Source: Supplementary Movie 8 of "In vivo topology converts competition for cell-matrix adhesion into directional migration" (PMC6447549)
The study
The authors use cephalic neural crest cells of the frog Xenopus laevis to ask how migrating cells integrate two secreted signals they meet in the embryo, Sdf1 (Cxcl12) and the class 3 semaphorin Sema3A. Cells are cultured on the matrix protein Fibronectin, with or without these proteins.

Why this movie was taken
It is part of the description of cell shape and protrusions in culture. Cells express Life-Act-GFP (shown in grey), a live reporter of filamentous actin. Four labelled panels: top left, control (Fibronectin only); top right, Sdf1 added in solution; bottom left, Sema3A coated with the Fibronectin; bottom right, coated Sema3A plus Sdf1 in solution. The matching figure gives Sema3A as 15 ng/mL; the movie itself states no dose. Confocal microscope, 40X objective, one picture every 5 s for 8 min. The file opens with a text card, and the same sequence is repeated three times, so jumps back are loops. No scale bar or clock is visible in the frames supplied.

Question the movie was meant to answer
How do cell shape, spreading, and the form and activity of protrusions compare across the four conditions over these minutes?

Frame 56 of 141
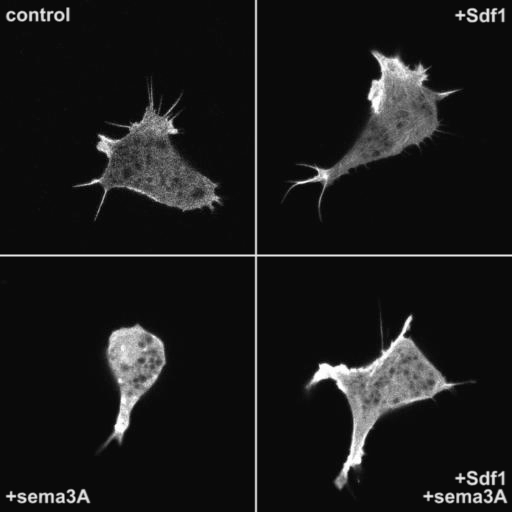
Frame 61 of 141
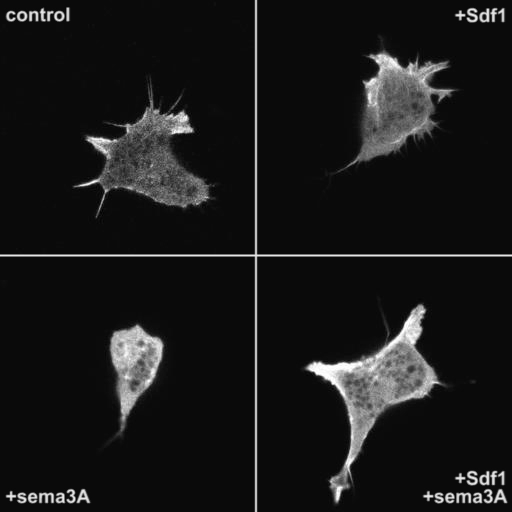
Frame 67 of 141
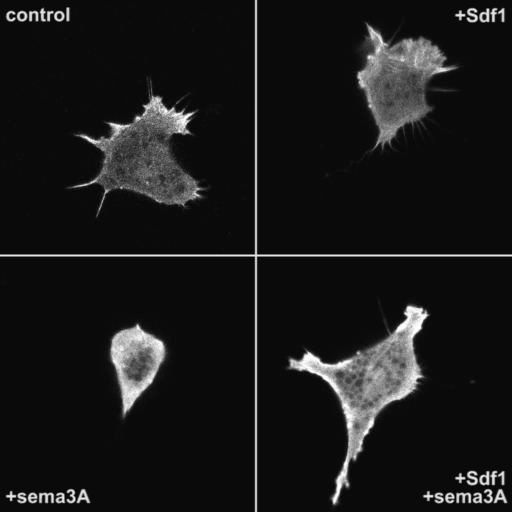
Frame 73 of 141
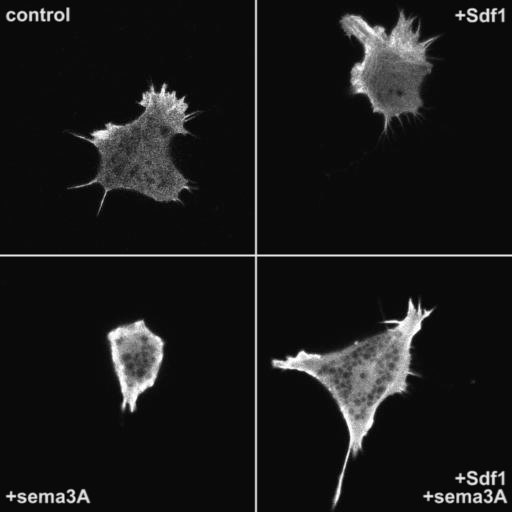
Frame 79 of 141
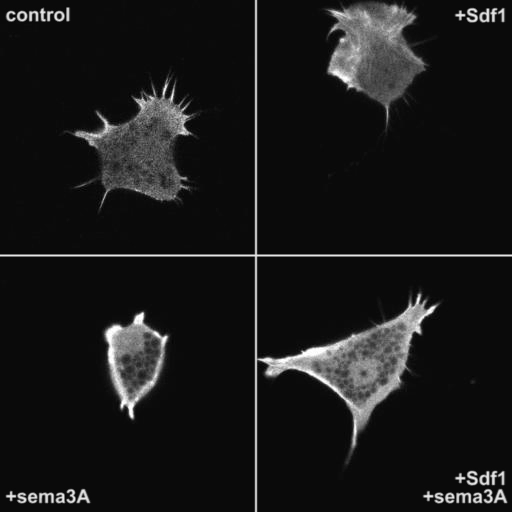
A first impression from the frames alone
Losing an anchored process is followed by new edge activity: sheets in the Sdf1-treated cells, a bleb-like bulge in the Sema3A cell. Frames: the Sdf1 cell pulls in its tail fingers at about 57-62, and a ribbed fan grows at its front by 65-67. The combined-signal cell's straight lower strand shortens at 78-80, and arm tips broaden at 83-88. The Sema3A cell loses its tail by about 67, then swells smoothly on one flank with weak Life-Act-GFP at about 68-70, with no sheet. Established: tail release can trigger front spreading in other crawling cells (retraction-induced spreading). Inference: each cell gets the same mechanical event (freed membrane, changed tension and pressure), and the signals may decide whether the answer is branched-actin protrusion or pressure-driven swelling. The notes call front and rear loosely coordinated and do not make this comparison. There is one event per cell, and some front activity precedes each release.

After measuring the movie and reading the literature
Bulges circle the rim of Sema3A-treated crest cells
In two of two Sema3A-treated neural crest cells followed closely, a swelling travels round the cell edge, and since one of these cells has no tail, losing a tail is not needed for it; whether Sema3A itself causes the circling is untested.

The question was whether losing an anchored process sets off new edge activity: sheets with Sdf1, a bleb with Sema3A. With three events, the order holds in two, and no event passes a test against chance. Tails were not cut, so cause is untested.

The file holds 47 unique images looped three times. In the Sdf1 cell the tail empties over frames 57-63 and edge gain elsewhere doubles at 62-63, but p = 0.10, the front was already active, and wide fans form later with no tail. This looks like ordinary forward movement. In the combined-signal cell the strand retracts at 78-79, but edge gain then drops and cell area shrinks.

In the Sema3A cell the tail fades (frames 56-66), then the right flank swells smoothly at 67-69 with a weak LifeAct rim that brightens as it draws back. The first reader saw only this flank. Unwrapping the edge shows the swelling moving over the top by frame 72 and down the left flank by 76, beyond every shuffle of the frames. A stricter direction test over the whole movie is not significant for this single wave. Focus does change then, but would not run round the rim in sequence.

Movie 9 gives an independent test: a compact Sema3A cell with no tail, imaged every 2 s. Its bulge makes more than a full turn in frames 59-97, and the one-way signal holds at three thresholds (0.44 forward, -0.09 backward, 0 of 200 nulls) and in each third of the movie. So circling is seen in 2 of 2 Sema3A cells examined at this time scale, and tail release is not required, though it may have timed the start in Movie 8.

It is not cleanly specific to Sema3A. The control cells show no rotation, but the Movie 9 Sdf1 cell shows a weaker one-way signal at low thresholds that disappears at a high one.

The best reading is a circus movement, a bleb propagating along the rim while cortex rebuilds behind it. That mechanism is inferred, as there is no membrane or myosin marker. Such movements are known: PMC2994655 describes them in isolated zebrafish embryonic cells on nonadhesive substrates. The source paper shows that Sema3A weakens adhesion (Supplementary Fig. 5) and rounds cells (Fig. 4) but, where read, does not mention circling; Supplementary Fig. 6 uses Movie 9's experiment only for microtubules. What remains new is this behaviour in two Sema3A-treated neural crest cells. The proposed common trigger is not supported.

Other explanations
1. One mechanical trigger (tail release), with the signal choosing sheet or bleb. For: Sdf1 gain follows tail loss by 4-5 frames; in Movie 8 the Sema3A bulge starts 5-10 frames after most tail loss. Against: Sdf1 p = 0.10, front active before and without release; combined-cell gain falls; circling with no tail in Movie 9. The control couples loss and gain at zero lag (r = 0.78, p = 0.07). Likelihood 0.1 as a general rule; 0.3 that release timed this one wave.
2. Refocus or rise out of plane. For: the texture index of the Sema3A cell goes from 0.047-0.049 to 0.062 near frame 75, and more yolk comes into plane. Against: it would be simultaneous round the rim; Movie 9 repeats the travel. It may inflate the area recovery (3251 to 4470 px). Likelihood as whole explanation 0.05.
3. Rotating actin-driven wave. For: it travels, and the edge is actin-rich afterwards. Against: smooth outline, low LifeAct while expanding. Likelihood 0.15.
4. Separate blebs falling in order. For: the Movie 8 direction test is not significant. Against: travel score, and the Movie 9 test. Likelihood 0.05.
5. Travelling edge bulges are common to these cells whatever the signal. For: the Movie 9 Sdf1 cell, p 0.000-0.047 at thresholds 6 and 8. Against: 0.143/0.027 at 10 and 0.283/0.817 at 12; no signal in the Movie 9 control or in the other three Movie 8 cells. Likelihood 0.35.

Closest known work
PMC2994655 (opened by keyword), nearest: isolated zebrafish prechordal plate cells on nonadhesive substrates, with Lifeact-GFP and a membrane marker; some blebs 'propagated around the cell circumference by asymmetric assembly of the actin cortex at the bleb neck', called circus movements and cited there as already described. Same: embryonic cells, low attachment, bulge travelling round the rim. Differs: zebrafish mesendoderm, no Sema3A. Left as new: the behaviour in Xenopus cephalic neural crest on Fibronectin with Sema3A, 2 cells.
PMC9337749 (opened by keyword): review; lower adhesion and higher contractility shift protrusions towards blebs. No passage on circus movements came back.
PMC6447549 (source, opened by keyword): same cells; Sema3A rounding and poor adhesion, no circling.
Recalled, not opened: Johnson 1976, circus movements in dissociated Xenopus embryonic cells; if as recalled, it makes this more ordinary still.
PMC3086868, PMC7028084, PMC3989058 (abstract openings only): round variable keratocytes at low adhesion; Arp2/3 loss and blebbing; bleb review.
No paper found on tail release with signal-dependent responses (searches 22, 28).

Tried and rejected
Measurements that went against the reading: (a) Movie 8 Sema3A direction test not significant at three thresholds, two lags (p 0.37-0.79). (b) Movie 9 Sdf1 cell: one-way signal at thresholds 6 and 8 (p 0.047, 0.000, 0.000, 0.007), mixed at 10 (0.143, 0.027; in a check 0.07, 0.365), none at 12 (0.283, 0.817). (c) Movie 9 travel score for Sema3A only borderline (4.94 v 95% null 4.62, maximum 5.21), and the control (3.25 v 3.06) and Sdf1 (6.00 v 5.95) also touched their nulls; fade-in frames were included. (d) Movie 9 Sema3A at lag 3 weaker (p 0.035-0.075). (e) The Movie 8 Sdf1 travel score was 3.77, just above one null (3.74) and below the other (4.19), so it is not counted.
Rejected: tail-loss to gain cross-correlation, no cell below p = 0.05. A possible bleb before release at frame 48 was only a blurred edge. The Sdf1 area jump at 82 is a stage shift after truncation at the panel top. Movie 11 repeats its images at 1 min, too coarse.

